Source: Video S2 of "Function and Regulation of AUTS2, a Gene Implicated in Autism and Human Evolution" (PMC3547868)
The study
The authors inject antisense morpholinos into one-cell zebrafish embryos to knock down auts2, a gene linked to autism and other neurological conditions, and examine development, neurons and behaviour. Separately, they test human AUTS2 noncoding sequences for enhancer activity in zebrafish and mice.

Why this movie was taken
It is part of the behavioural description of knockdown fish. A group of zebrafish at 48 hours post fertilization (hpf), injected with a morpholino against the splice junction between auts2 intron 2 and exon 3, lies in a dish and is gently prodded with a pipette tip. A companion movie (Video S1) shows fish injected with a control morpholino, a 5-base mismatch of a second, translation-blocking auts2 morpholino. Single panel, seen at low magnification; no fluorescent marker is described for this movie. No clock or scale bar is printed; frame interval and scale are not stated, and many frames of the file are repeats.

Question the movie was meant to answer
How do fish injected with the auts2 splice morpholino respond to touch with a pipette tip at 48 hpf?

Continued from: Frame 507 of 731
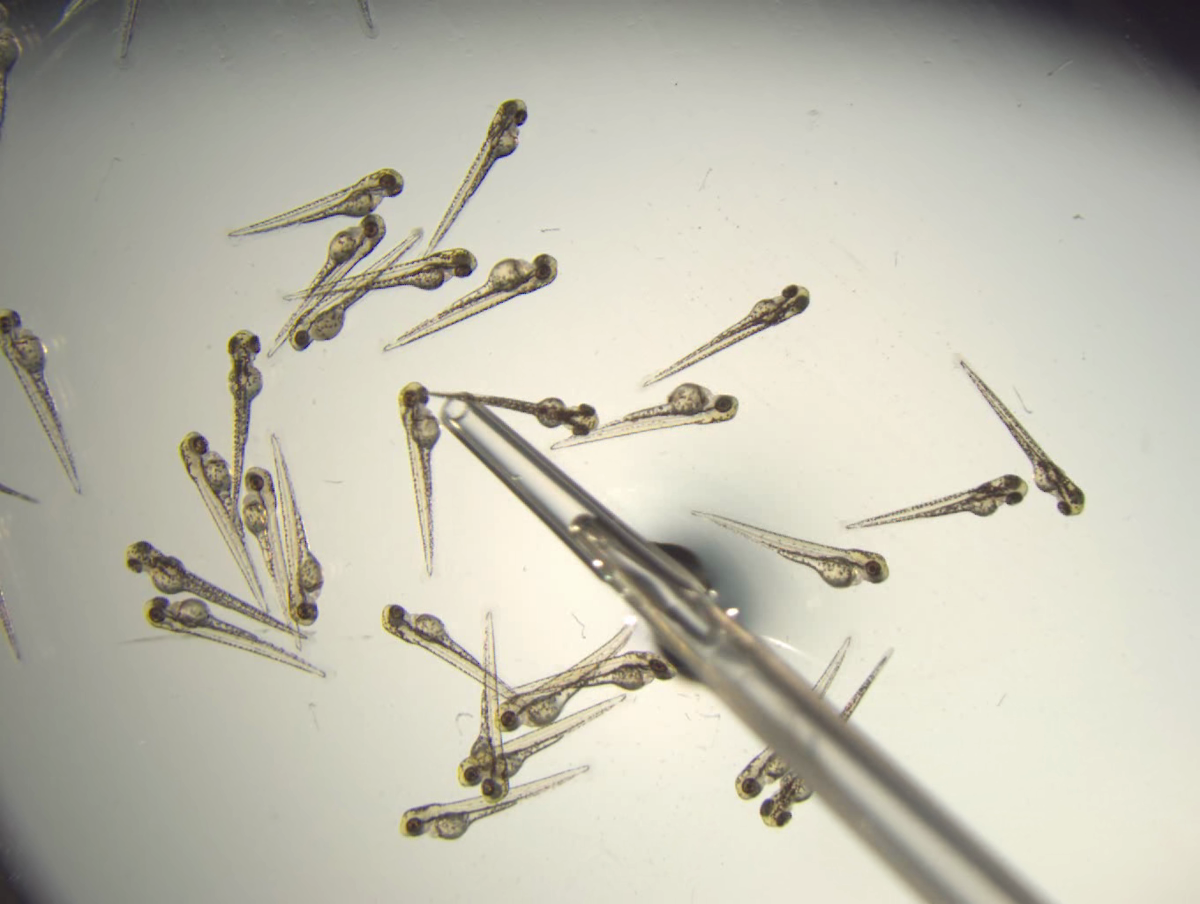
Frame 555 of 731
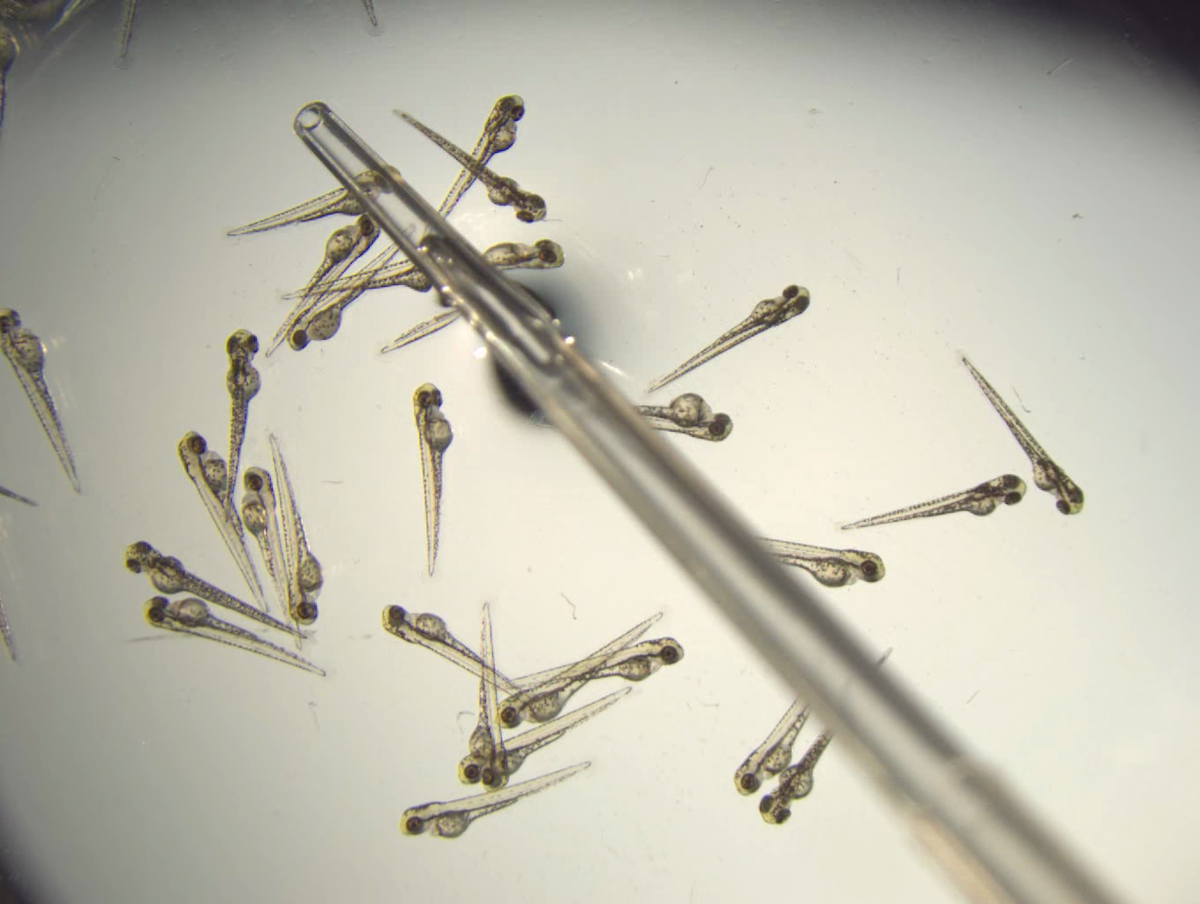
The tail-swept fish is carried more than a body length into a resting group and still shows no clear escape. It first swings round and travels with the advancing tip, tail leading and head trailing, as expected if its tail is being dragged. The shaft then hides it, and it reappears on the other side, straight-trunked and lying across a groupmate. Most of this journey looks passive, but a brief muscle-driven movement while hidden cannot be excluded. Once clear of the tip, it stays nearly where it was left, without a sustained swimming bout.

Rohon-Beard endings in its tail were probably stimulated throughout, though steady dragging adapts touch receptors and is a weaker trigger than a flick. The fish earlier pushed by its head also stays put after release. Members of the newly reached group do not flee, although contact with them is unproven. This again fits unreliable initiation or a raised threshold, since a groupmate swam earlier, but habituation or fatigue in the dragged fish remains possible.

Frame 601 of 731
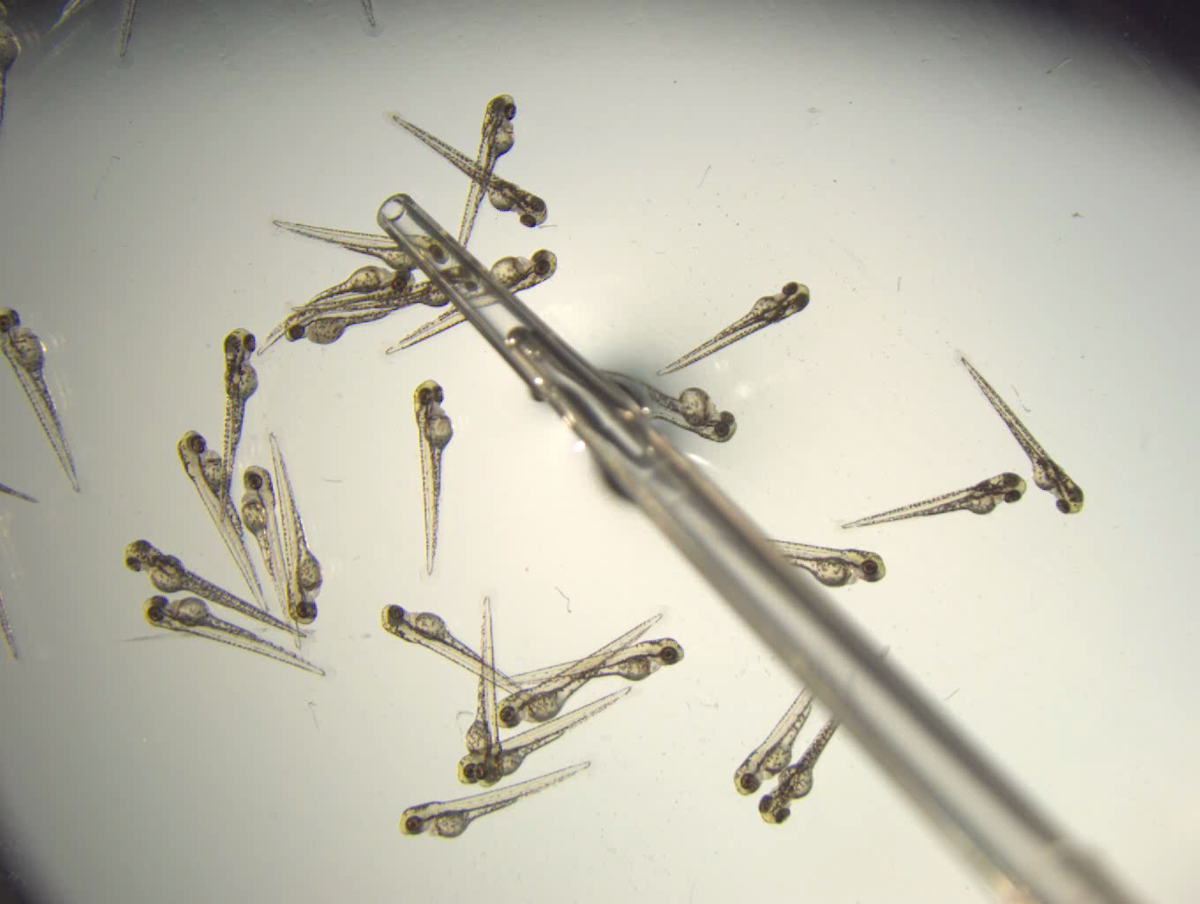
The newly reached group is now being moved by the pipette, and these fish also fail to swim away. While the shaft rests among them they stay still. As it draws back, the fish with its head under the shaft is pulled along head-first with its tail trailing. A neighbour's head is swept the same way while its tail stays nearly in place, and the bodies beside it close together like a folding fan. The movement starts with the pipette and keeps pace with it, so passive transport explains it without axial muscle contraction; a slight trunk curve in one packed fish could come from pressure or refraction.

Contact with this group was unproven earlier, but is now evident from the displacement. Trigeminal endings were probably pressed in at least two fish, yet no swimming bout followed. Slow dragging is a mild stimulus, so this still fits unreliable initiation or a raised threshold. Fish away from the shaft remain at rest.

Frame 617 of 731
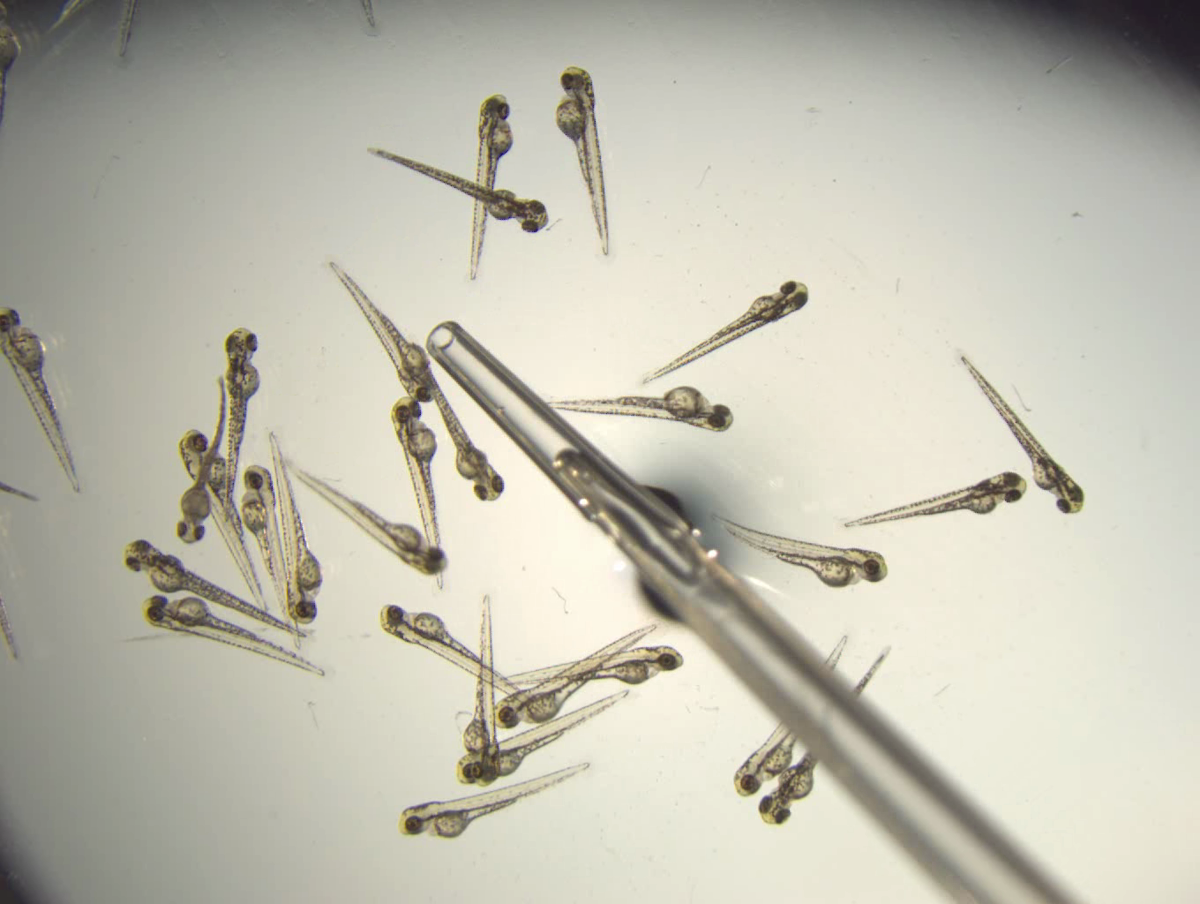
The newly reached group now breaks into real escape behaviour. Its fish are first drawn a little further by the withdrawing pipette, without swimming. In the next distinct view all five have left the pile: at least three are blurred or strongly curved, two of them beside the tip, and one has already travelled beyond a resting crossed pair and stopped. The bends show axial muscle contracting. The fish leave in different directions, while the crossed pair close by barely moves, so a water jet alone is a poor explanation.

The bouts do not all end together. Two fish lie nearly straight beside the tip, but one that has reached a distant cluster still has its tail bent, and the tail of another is blurred as it moves away. The near-simultaneous burst may have spread as one swimmer struck its packed neighbours, though here the first mover cannot be identified. Several fish therefore have a working motor pathway and muscle, which favours a raised threshold or unreliable initiation over paralysis. Whether the stimulus was a sharper touch or accumulated contact is unclear.

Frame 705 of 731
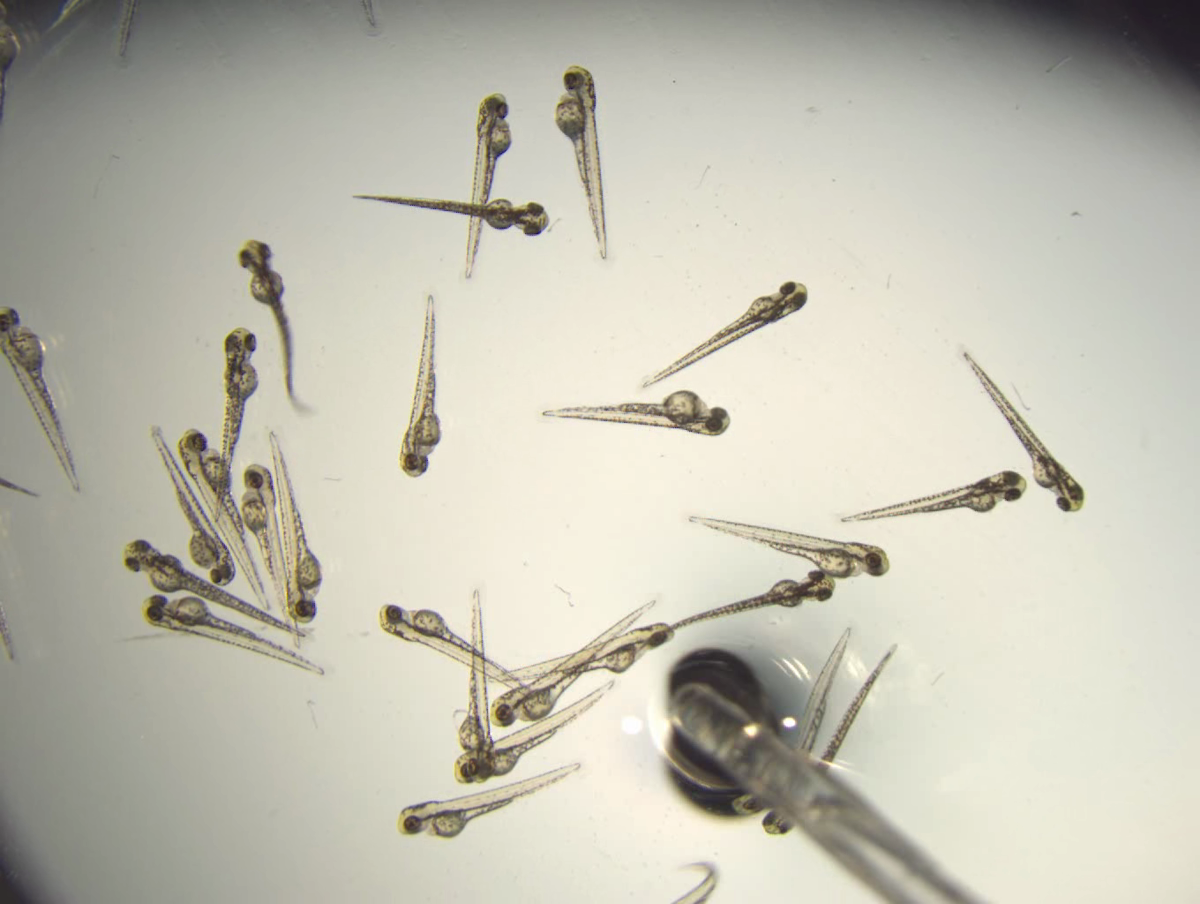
Two fish beside the tip now make clear escapes, while swimmers from the burst are still finishing their bouts. The clearest touch response comes as the tip moves down beside the trunk of the fish that was earlier pushed by its head without responding. In one view it lies straight; in the next it is a blurred, tightly curled body against the tip; then it is away toward the distant cluster, where it nearly stops before its tail bends again and it swims on. A second fish, partly under the tip, darts through the packed group and nearly out of view, its tail curled. Withdrawing water could have helped it, but the crossed group it passed barely moved.

A third fish had already left the pile before this. It keeps going, slowly and with a curved trunk, under the shaft for about two body lengths, and the one that reached the distant cluster goes on bending its tail in place before straightening. Both outlast the burst with no tip driving them, which fits sustained output from spinal swimming circuits.

The fish closest to the tip on its other side only pivots and slides a little, straight-trunked. Motor pathways clearly work, and one animal both fails and responds at different times, so variable initiation or touch strength is a better explanation than a fixed difference between fish alone.

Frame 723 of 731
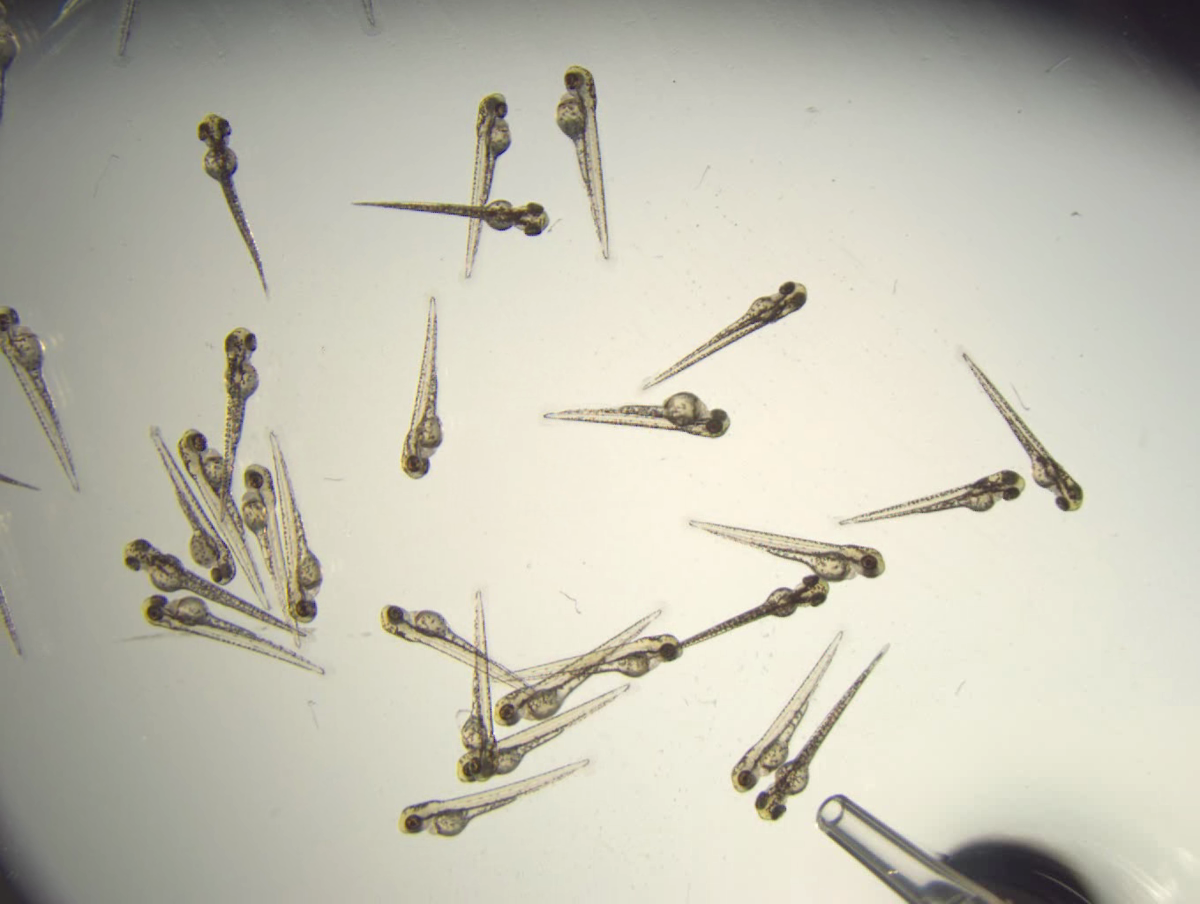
The fish that had curled beside the tip and fled is still swimming while the pipette withdraws on the far side of the dish. It advances head-first by about 0.7 of a body length, its tail curved and blurred on the way, then lies straight and stops. With no tip near it and the neighbouring cluster still, axial muscle must be driving this movement. Spinal swimming circuits can evidently keep running, or restart, after stimulation stops, although the frames do not resolve alternating bends. The curled fish at the edge has left view.

By contrast, two fish uncovered from beneath the pipette remain side by side and straight, with no escape as the tip withdraws past their heads. Contact is unproven, and their brief bent look was refraction. Together these fish support variable initiation rather than paralysis, but linking that to auts2 loss needs the control comparison.

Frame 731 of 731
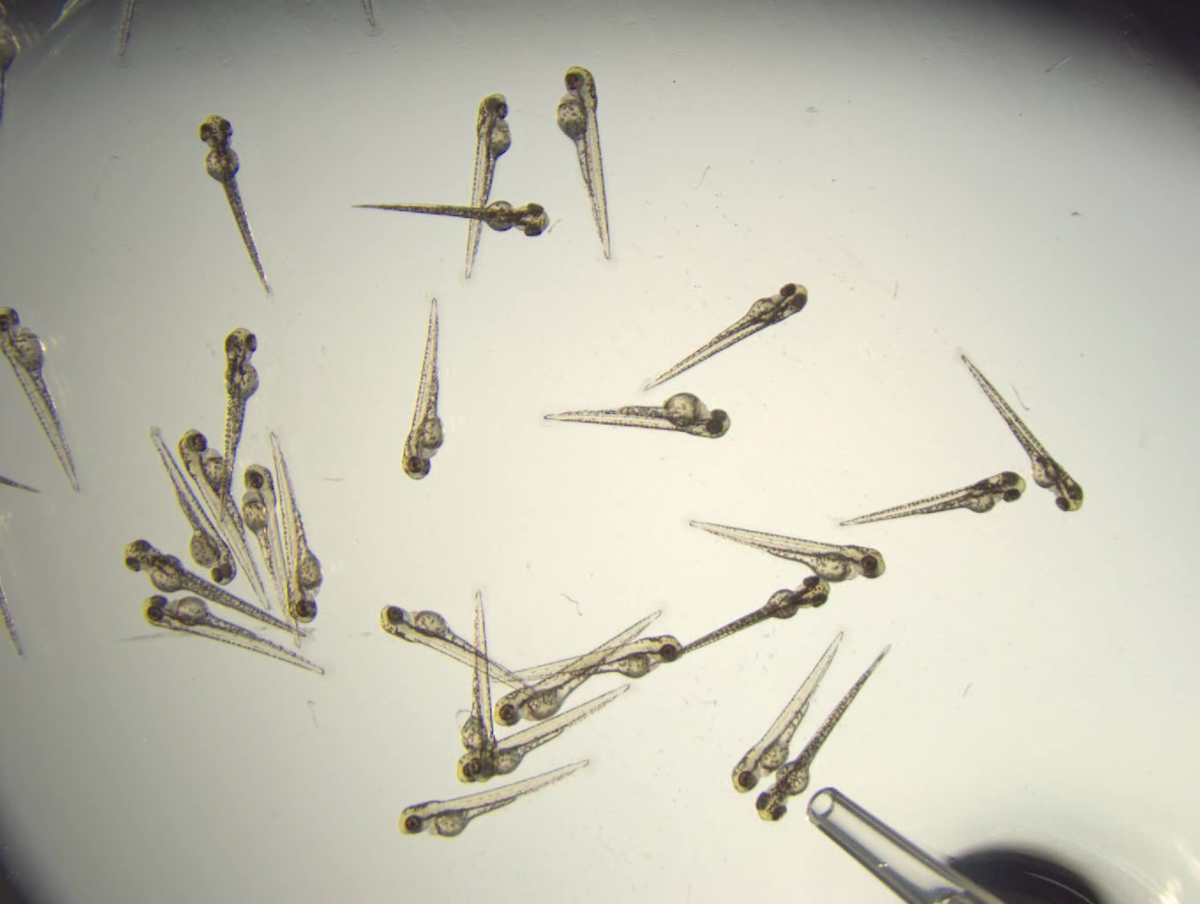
All visible fish are now at rest, including the one near the distant cluster whose swimming outlasted the stimulus, so its bout has ended and its trunk stays straight. The pipette tip edges slightly nearer the heads of the uncovered pair without visibly touching them, and neither moves. With no contact shown, this quiet is ordinary for the age and tests no touch circuit.

The movie thus ends with a mixed answer: many fish were pushed without escaping, while several swam with clear axial bending, some of them fish that had failed to respond earlier. Trunk muscle and spinal motor output therefore work in at least some fish, and the weak point is probably how reliably touch starts a bout. Whether the fault lies in sensory neurons, hindbrain relays or motor recruitment cannot be told here, and uneven knockdown, variable prodding and habituation remain alternatives.

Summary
In normal 48 hpf zebrafish, touch excites trigeminal endings in the head or Rohon-Beard endings in the trunk and tail. These recruit hindbrain and spinal circuits [PMC4904276], and alternating trunk-muscle contraction drives the fish away. Here about thirty auts2 splice morphants with straight trunks lay still as the pipette reached them. Early passes over heads (frames 1-27) drew no response, but contact was unproven. One fish was then pushed round by its tail, shoving neighbours, without swimming (frames 27-225). About six more were moved passively by frame 369.

Around frames 411-419 that packed group scattered, starting with a fish on the side away from the tip, which swam about three body lengths and out of view. Other fish were pushed or dragged without a clear escape up to frame 601. All five fish of another group then burst apart (frame 611). A fish that had earlier ignored a head push curled against the tip and fled (frames 667-675), and a neighbour darted off. The first of these was still swimming, far from the tip, at about frame 715. All visible fish were at rest at frame 731. Times are frame numbers because the interval is unknown; a new image appears only about every eight frames.

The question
The fish respond to touch inconsistently, and often not at all. Many are displaced without a visible bend or bout; the clearest cases are frames 27-225, 289-369 and 467-507. Others swim with curved trunks (around frames 411-451, 611-617 and 667-715), so the group is not paralysed. A raised threshold or unreliable initiation is my inference.

The control movie differs mainly in how surely contact ends in escape. There, most of a crowded group scatters soon after the first touch, and the fish tested afterwards, singly or as a pair, all leave. Yet a control fish also lay still while the tip pushed it aside for many frames before darting off, so silence during a slow push is not itself the defect. The two movies differ in crowding and prodding, the control is a mismatch of a different morpholino, contact is often uncertain and latency cannot be measured. The fault cannot be located: fewer spinal motor neurons and fewer spinal sensory neurons have both been reported in auts2a morphants [PMC9008325].

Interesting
First, the same fish both fail and respond. Six pushed passively later scattered, and one that ignored a head push later curled and fled from the tip. That is hard to explain by uneven knockdown alone; touch strength, site and habituation remain possible. I am fairly sure of the identities and unsure of the cause. Calibrated single touches to isolated fish, with high-speed video and auts2 splice RT-PCR on each fish, would separate these.

Second, the first scatter began about 1.4 body lengths from the tip, in a fish that the tip was not touching at the time. Escapes may spread through touching bodies, though a delayed response to earlier contact is possible. The order is clear at this sampling; the cause is not. Comparing isolated and touching fish under high-speed video would test this.

Third, some fish swam or bent their tails long after the tip had left; one nearly stopped, then swam on about 1.5 body lengths. Once started, the swimming circuit may sustain or restart output, leaving initiation as the weaker step. The movement is clear; that interpretation is tentative. Motor-nerve recordings during skin touch and direct hindbrain stimulation, in morphants and matched controls, would test it.

